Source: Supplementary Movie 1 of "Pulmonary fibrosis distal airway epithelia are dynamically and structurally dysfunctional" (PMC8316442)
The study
The authors grow primary human epithelial cells from small distal airways (under about 2 mm wide), from donors without chronic lung disease and from patients with IPF, on porous Transwell membranes. Once the cells are confluent, the medium above them is removed (air-liquid interface, ALI) and the layer matures over about two weeks. They measure cell movement and cell shape in the layer during this time.

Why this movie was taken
It is part of the basic comparison of control and IPF layers at early and late ALI days. This one shows untreated control distal epithelium at day 4 of ALI. It is a single phase-contrast view with no fluorescent marker, so grey levels do not report any particular molecule. 20x magnification, one image every 5 min for 200 min; the red clock at top left reads hours:minutes (00:05 to 03:20). Scale bar 100 µm.

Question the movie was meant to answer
At this stage of maturation, how much do the cells of a confluent control layer move, if at all, and is any movement coordinated between neighbours?

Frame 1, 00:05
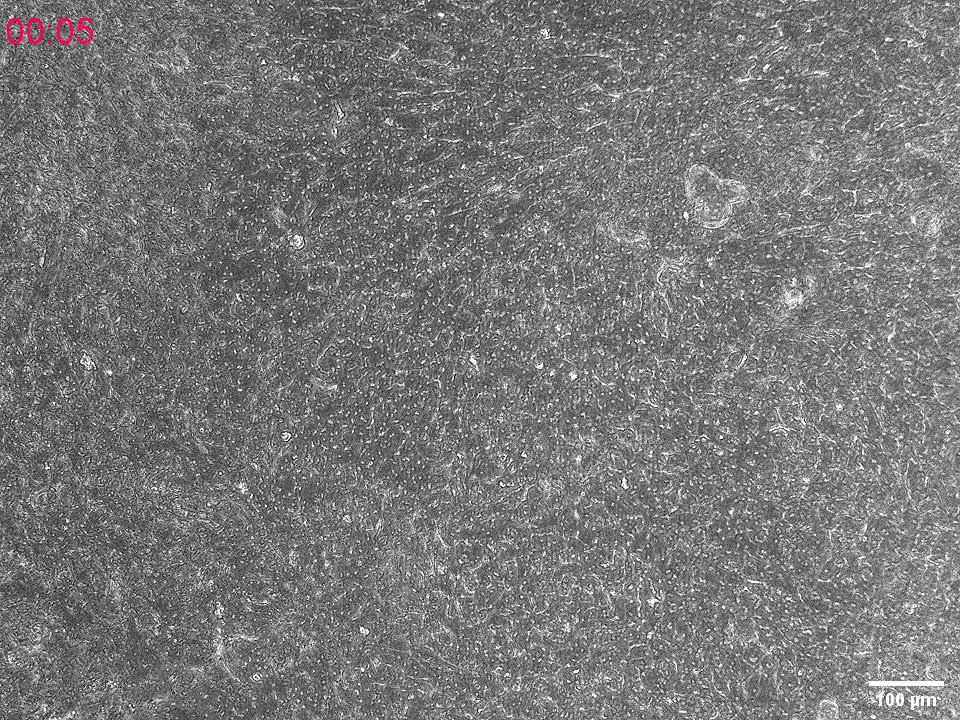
Airway basal cells, the stem cells of this epithelium, have been grown to confluence on a porous membrane and have had air above them for four days. In such cultures, basal cells normally stay anchored to the support while their daughters rise to the surface and, over about two weeks, become secretory and ciliated cells. Neighbours are coupled by E-cadherin junctions linked to actomyosin, and tight junctions seal the apical surface. Confluence does not by itself stop movement: in other epithelia, cells can crawl in coordinated packs (an unjammed state) or be caged by their neighbours (jammed). The movie tests which applies here in a control layer with no wound edge to invite migration.

The layer is continuous, with no open gap across more than a millimetre, so any cell that moves must carry or slip past its neighbours. Individual borders are hard to trace, and the small bright points could be cell features or membrane pores; only cell features should travel with the cells. Short streaks run roughly parallel in the upper part, perhaps marking locally aligned cells. Scattered refractile bodies are probably shed or dying cells on top, and the larger lobed structure may be a clump or raised patch. One frame cannot show whether the layer is flowing.

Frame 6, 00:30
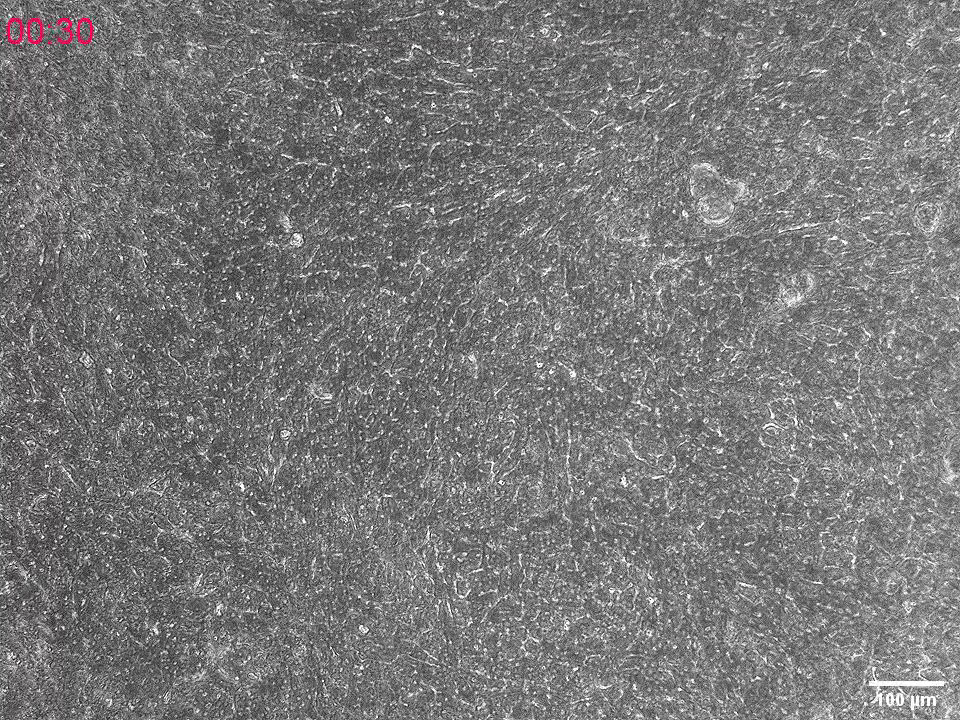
The layer is already flowing as a sheet, although the bright points make this hard to see. Cell texture drifts coherently in nearly every region at about half a micrometre per minute: crosswise and downward in the upper left, mainly downward at lower left, and the opposite way across at lower right. Adjacent regions share headings, as expected if cells crawl on the membrane and adhesion keeps neighbours in step. A small raised patch left of centre joins in, shifting about 12 µm, roughly a cell width.

Many compact refractile bodies and fine bright points hold their places over these 25 minutes. This mismatch excludes simple stage drift and suggests that the fixed features are not carried by the cells; many points are probably membrane pores, so their stillness says nothing about jamming. The lobed structure alters its outline slightly but hardly travels. The streaks in the upper part look clearer, which a small focus change could also produce, so this is not evidence of cell elongation. No gap opens, so movement occurs within an intact sheet.

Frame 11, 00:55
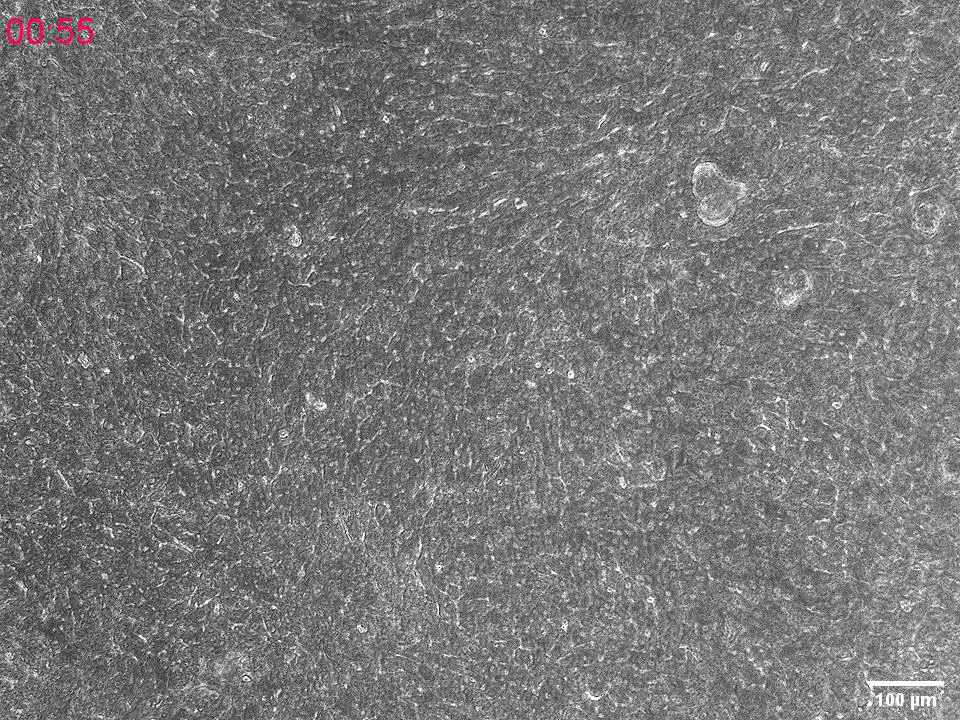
The layer keeps flowing as one sheet whose heading varies by region. Upper-left cells move crosswise and downward at about 0.75 µm per minute, lower-left cells mainly downward at about 0.6, and lower-right cells the opposite way across at nearly 0.6; the layer around the lobed structure is almost still. Headings change gradually between these regions, so neighbours probably crawl together rather than jostle independently.

The raised patch left of centre creeps another 13 µm or so, at about half a micrometre per minute, which matches the cells around it and suggests they carry it. It has become smaller and brighter, so it may be a cell rounding up or being extruded, or a loose body riding on the surface. The compact refractile body just below it still holds its place.

Many of the fixed bright points are losing contrast, as membrane pores would if focus shifts toward the cells; this exposes the moving streaks rather than creating them. If the streaks mark cell borders, neighbours are probably remodelling junctions as they flow. The sheet remains unbroken.

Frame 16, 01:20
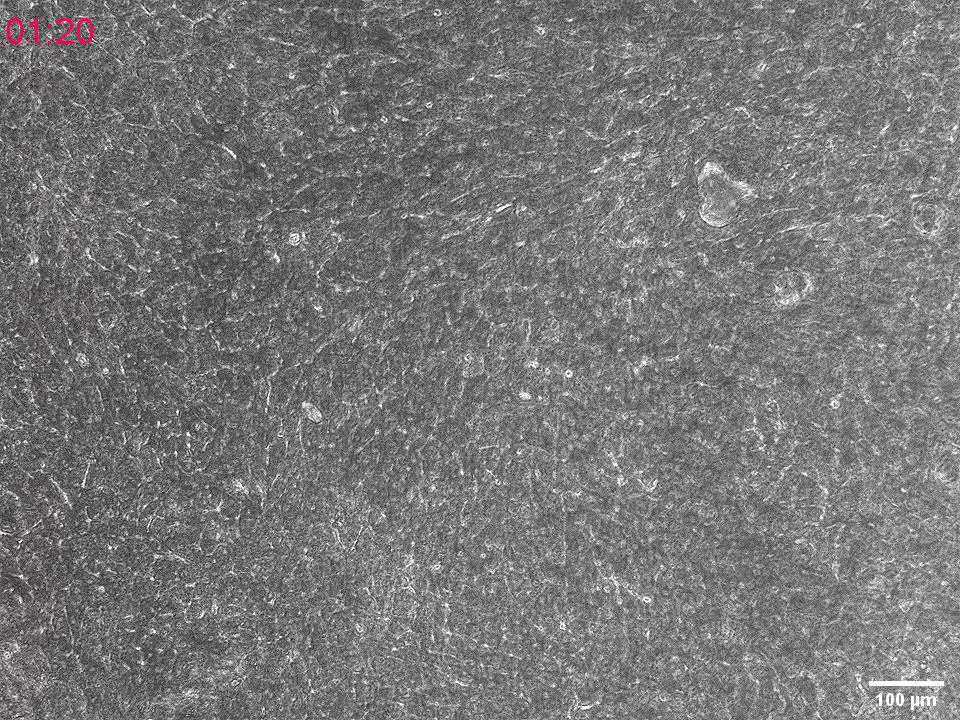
The layer's flow continues, and features that persist now let it be followed by eye. Left of centre, the raised patch creeps another 13 µm or so toward the compact refractile body below it, keeping its earlier pace of about half a micrometre per minute, the same as the cells around it. It has filled out into a smooth oval, which weakens my suggestion that it was a cell rounding up for extrusion. The lobed structure hardly travels, but one side lobe stretches outward by about 10 µm, so its cells are probably soft and being pulled.

In the upper left, where cells move fastest at about 0.8 µm per minute, one streak advances roughly 10–20 µm along its own axis in about 15 minutes. Nearby, a bright fold that had been closing on a stationary body since the start passes across it and emerges on the far side. If the streaks mark cell borders, neighbours are sliding within the intact sheet past objects fixed to the support. Mid-layer cells, which had drifted partly sideways, now head more steeply down, so the stream is changing course.

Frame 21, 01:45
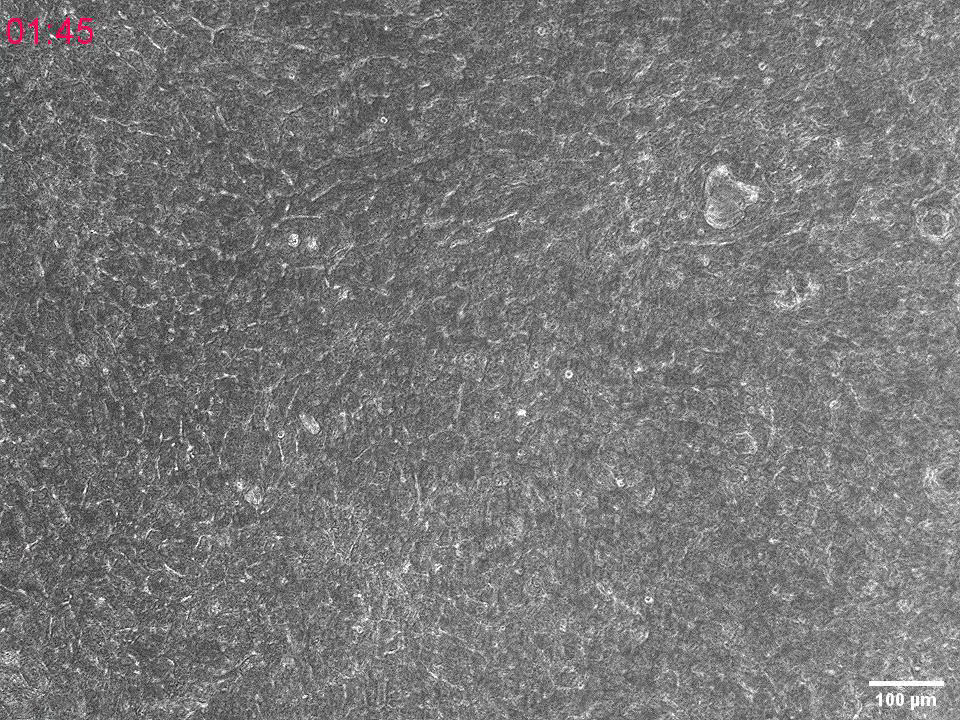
The layer now shows neighbours moving together at its fastest typical pace so far, about 0.6 µm per minute. The raised patch left of centre travels some 15 µm and a small bright body nearly 300 µm away some 23 µm, both steeply downward, at 0.6 and 0.9 µm per minute, past refractile bodies that hold still. In the upper layer, the bright body that has just crossed a stationary one glides on until the two are roughly 25 µm apart. Because it arrived from the other side, these are not sisters parting after division; the cells are probably carrying it while the fixed body lies on the membrane.

Upper-left cells move crosswise at about 1 µm per minute, and the lobed structure begins to follow by about 6 µm. Headings turn smoothly from this stream to the steep descent in mid-layer. Cells probably crawl against the membrane while E-cadherin junctions keep neighbours in step, which fits an unjammed layer.

Beside another fixed body, at lower left, a second raised patch rises out of the layer, about 27 µm across. It may be a clump of cells or a small blister. No gap opens.

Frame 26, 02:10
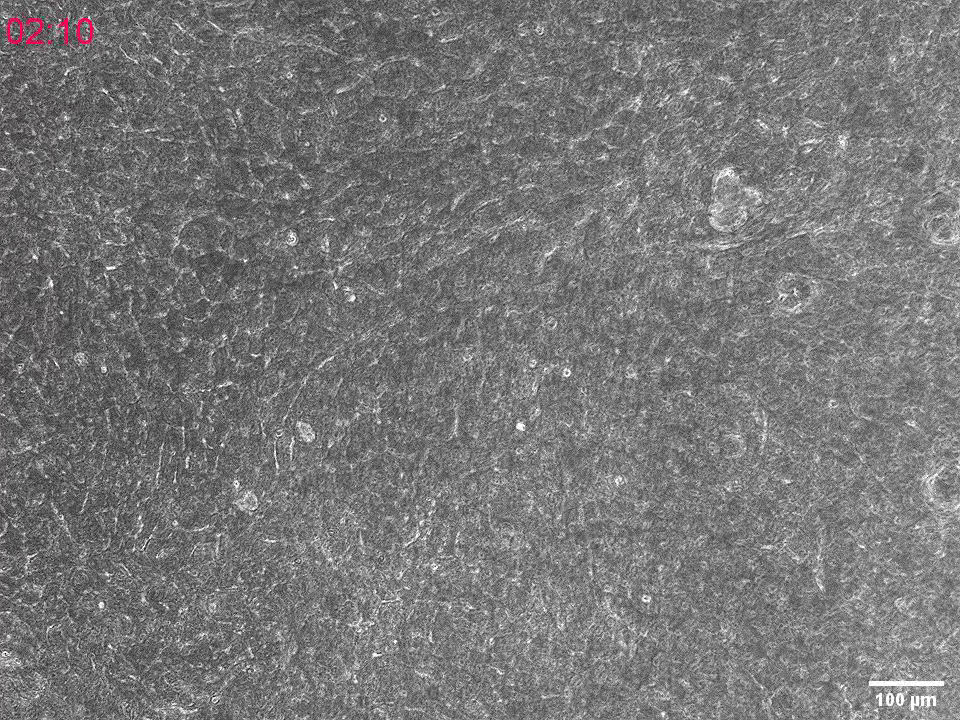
The layer keeps flowing, and its course has persisted well beyond half an hour, favouring directed crawling over jostling in place. The small bright body in mid-layer advances another 20 µm or so and the raised patch left of centre about 12 µm, both on their earlier headings. In the upper layer, the body that crossed the stationary one glides on steadily until they are roughly 45 µm apart, which further supports cells carrying it.

A small pair of bodies between these regions moves diagonally, at an intermediate heading. Cell texture between them also turns step by step, so the two "streams" are parts of one turning flow, as expected if adhesion makes cells follow their neighbours. Near the patch, many streaks lie along the direction of travel, but in the upper layer this match is weak or absent, so streaks do not reliably show where cells are heading.

The second raised patch, at lower left, moves about 10 µm away from the fixed body beside which it arose. The lobed structure develops clefts between rounded lobes as it shifts slightly, so it is probably a deformable cell clump. A faint rounded outline, some 80–90 µm across, emerges at upper left; whether it is a local swirl or a slight bulge is unclear. The sheet stays unbroken.

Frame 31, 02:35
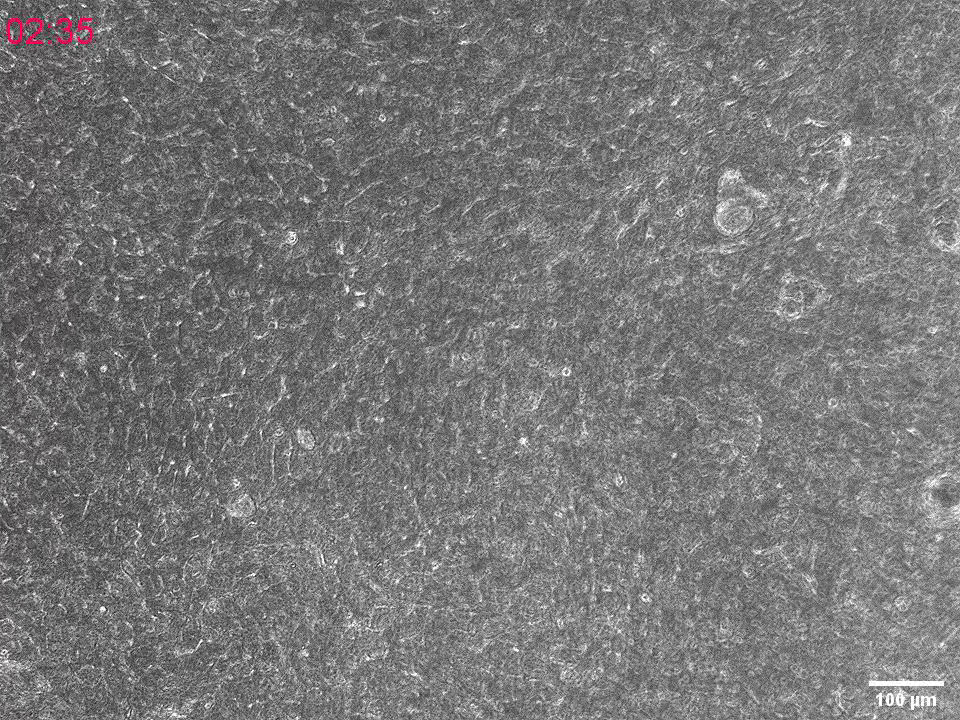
The layer keeps flowing as an intact sheet, without general slowing, but not all parts move at the same pace. The small bright body in mid-layer advances about 18 µm and the companion of the stationary upper-left body another 18 µm, leaving those two some 60–65 µm apart. Both keep close to 0.7 µm per minute. The pair between them again takes an intermediate diagonal course, covering about 15 µm, which supports one gradually turning flow. The raised patch left of centre manages only about 8 µm, so cells there may be slowing, or the patch may slip against its carriers.

The faint rounded outline at upper left breaks up and its streaks rearrange, so it was probably a passing arrangement of borders rather than a lasting bulge or swirl. In the lobed clump, the lower lobe rounds into a smooth dome about 50 µm wide. Cells there may be compacting by cortical tension, or fluid may be filling a cyst; phase contrast cannot separate these.

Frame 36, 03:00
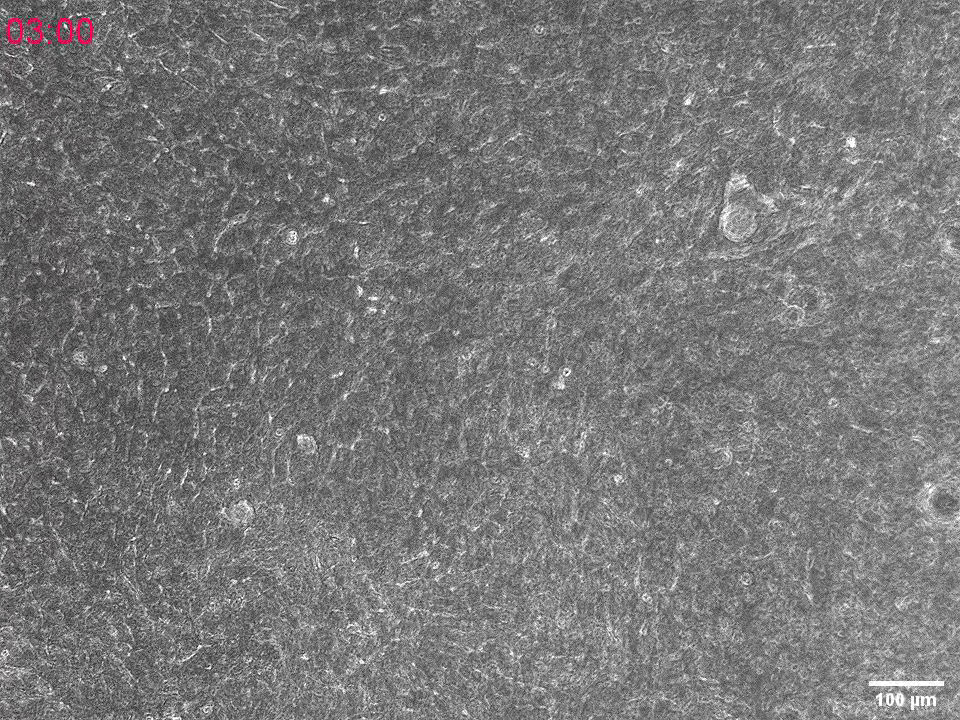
The layer is still flowing as an unbroken sheet three hours in, with no sign of jamming. The small bright body in mid-layer advances another 16 µm or so, its heading bending slightly toward that of the upper stream. The body that passed the stationary upper-left one gains about 20 µm, leaving them roughly 85 µm apart, and the pair between them again travels diagonally. The raised patch moves only about 6 µm while cells around it keep close to half a micrometre per minute, twice its pace. The patch is therefore lagging behind its neighbours, probably because it grips them poorly or is partly held by the membrane. The wider lower-left layer has slowed as well, to about 0.4 µm per minute.

At left, between the upper stream and the patch, streaks that were a loose tangle now run more steeply, and one curved streak about 60 µm long lasts for several images. Cells there move crosswise or diagonally, so these streaks lie across the flow. If they are borders, they may be the front or rear edges of crawling cells rather than sides stretched along their path.

The lobed clump drifts about 10 µm, and its round dome becomes slightly egg-shaped. This favours a soft, deformable body, but a cyst remains possible.

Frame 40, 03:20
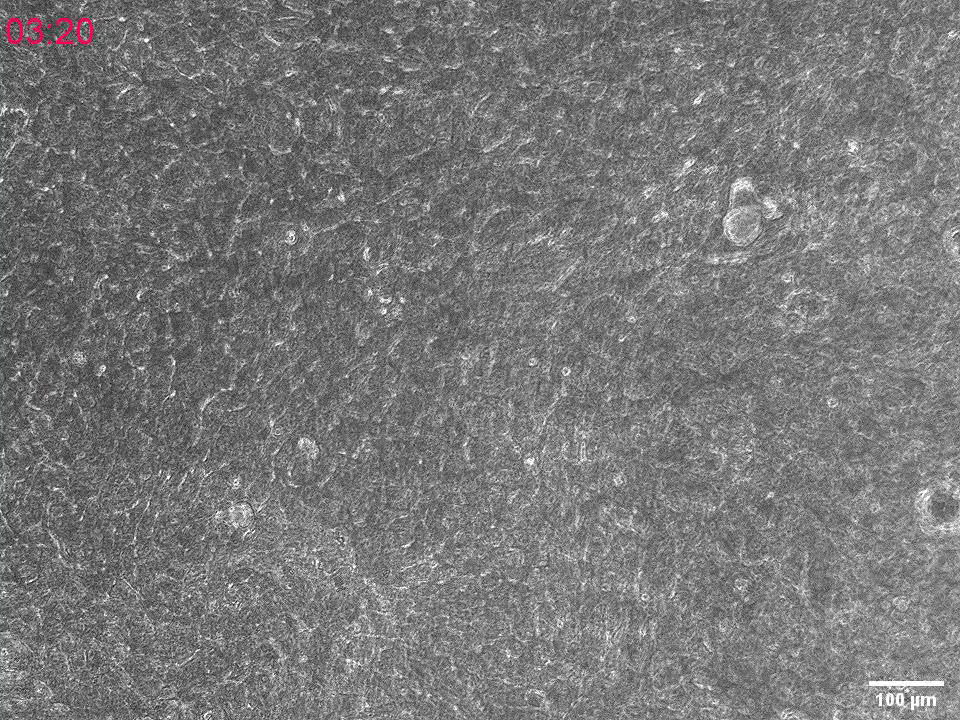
The layer is still flowing without a gap as the movie ends. The body in mid-layer advances another 12 µm or so and the companion of the upper-left body about 15 µm, leaving the latter roughly 100 µm from its stationary partner. Both keep near 0.6–0.7 µm per minute, while the raised patch covers only about 5 µm, again half the pace of the cells around it, and the lobed clump about 7 µm. The upper stream still moves at about 1 µm per minute, so regional differences persist.

At left, two steep streaks shift about 10–15 µm sideways past fixed bodies, carried broadside by the stream. If they are borders, cells here are travelling across their long edges rather than along them.

For this control layer at day 4, the answer is substantial, coordinated movement with a heading that varies by region, as expected of an unjammed epithelium. Its typical 0.5–0.6 µm per minute is far above the 1.8 µm per hour that one bronchial study used to call layers migratory (PMC13213797). Neighbours' velocities stay alike over roughly 200–250 µm, many cell widths, before the resemblance falls to half. The driving forces remain inferred.

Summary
Airway basal cells four days into ALI form a confluent sheet whose cells probably crawl on the membrane while E-cadherin junctions link neighbours. The machinery itself is not visible. The sheet flowed from the first images to the last at a typical 0.5–0.6 µm per minute, past compact bodies and fine points, probably on or in the membrane, that held still. Upper-left cells ran crosswise, quickening from about 0.7 to 1 µm per minute by 01:45. Mid-layer cells turned from a sideways descent to a steep one by 01:45, then partly toward the upper stream's heading. Lower-left cells moved mainly downward and slowed from about 0.65 to 0.4 µm per minute. Together this looks like one turning flow. From 01:45 to 03:20 a small body in mid-layer travelled about 65 µm. A bright fold crossed a stationary upper-left body around 01:10 and ended about 100 µm beyond it. The raised patch left of centre moved about 80 µm over the movie but slowed after 01:45. A second raised patch rose at lower left between 01:20 and 01:45, and the lobed clump rounded partly into a dome from 02:35. No clear tear opened, although one dark-centred ring at the margin is ambiguous.

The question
Cells in this control layer move substantially at day 4, and their movement is coordinated between neighbours, as expected of an unjammed layer. Comparing 00:05, 01:45 and 03:20 shows moving features passing stationary ones, which excludes stage drift. Adjacent regions share headings throughout, and velocities resemble each other over roughly 200–250 µm before the resemblance falls to half; one field about 1.3 mm wide makes that only an estimate. The movie therefore answers both parts at the scale of cell groups. Single borders are hard to follow, so cell shape and neighbour exchange cannot be measured. One 200-minute view also cannot show when the layer jams or how IPF cells differ.

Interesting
First, the raised patch slowed from about 0.6 to 0.25 µm per minute while cells around it kept close to 0.5. It probably slips over its carriers or is partly held by the membrane, but the lower-left layer slowed too, so patchy jamming may contribute. Labelled nuclei and velocity mapping, continued to later ALI days, would distinguish these. Basal cells have been proposed as the source of traction in such layers (PMC10151827); traction maps would test that here.

Second, the lobed clump developed a smooth dome by 02:35, and a new raised patch, about 27 µm across at 01:45, widened to about 35 µm by 02:35. Cells may be compacting, or pumping fluid into a cyst or blister; fluid-filled domes form in other confluent epithelia (PMC10690596). The shape changes are clear, their cause is not. Confocal z-stacks with F-actin and ZO-1, plus ion-transport inhibitors, would test it.

Third, a ring at the far margin gained a dark centre by 02:35 and travelled about 60 µm between 00:55 and 03:20, mostly downward. It could be a fluid-filled dome, a cyst or a small hole; I am confident only of its movement. Z-stacks and local dye leakage would separate a sealed dome from a breach, and a wider view would show whether the flow is shared.

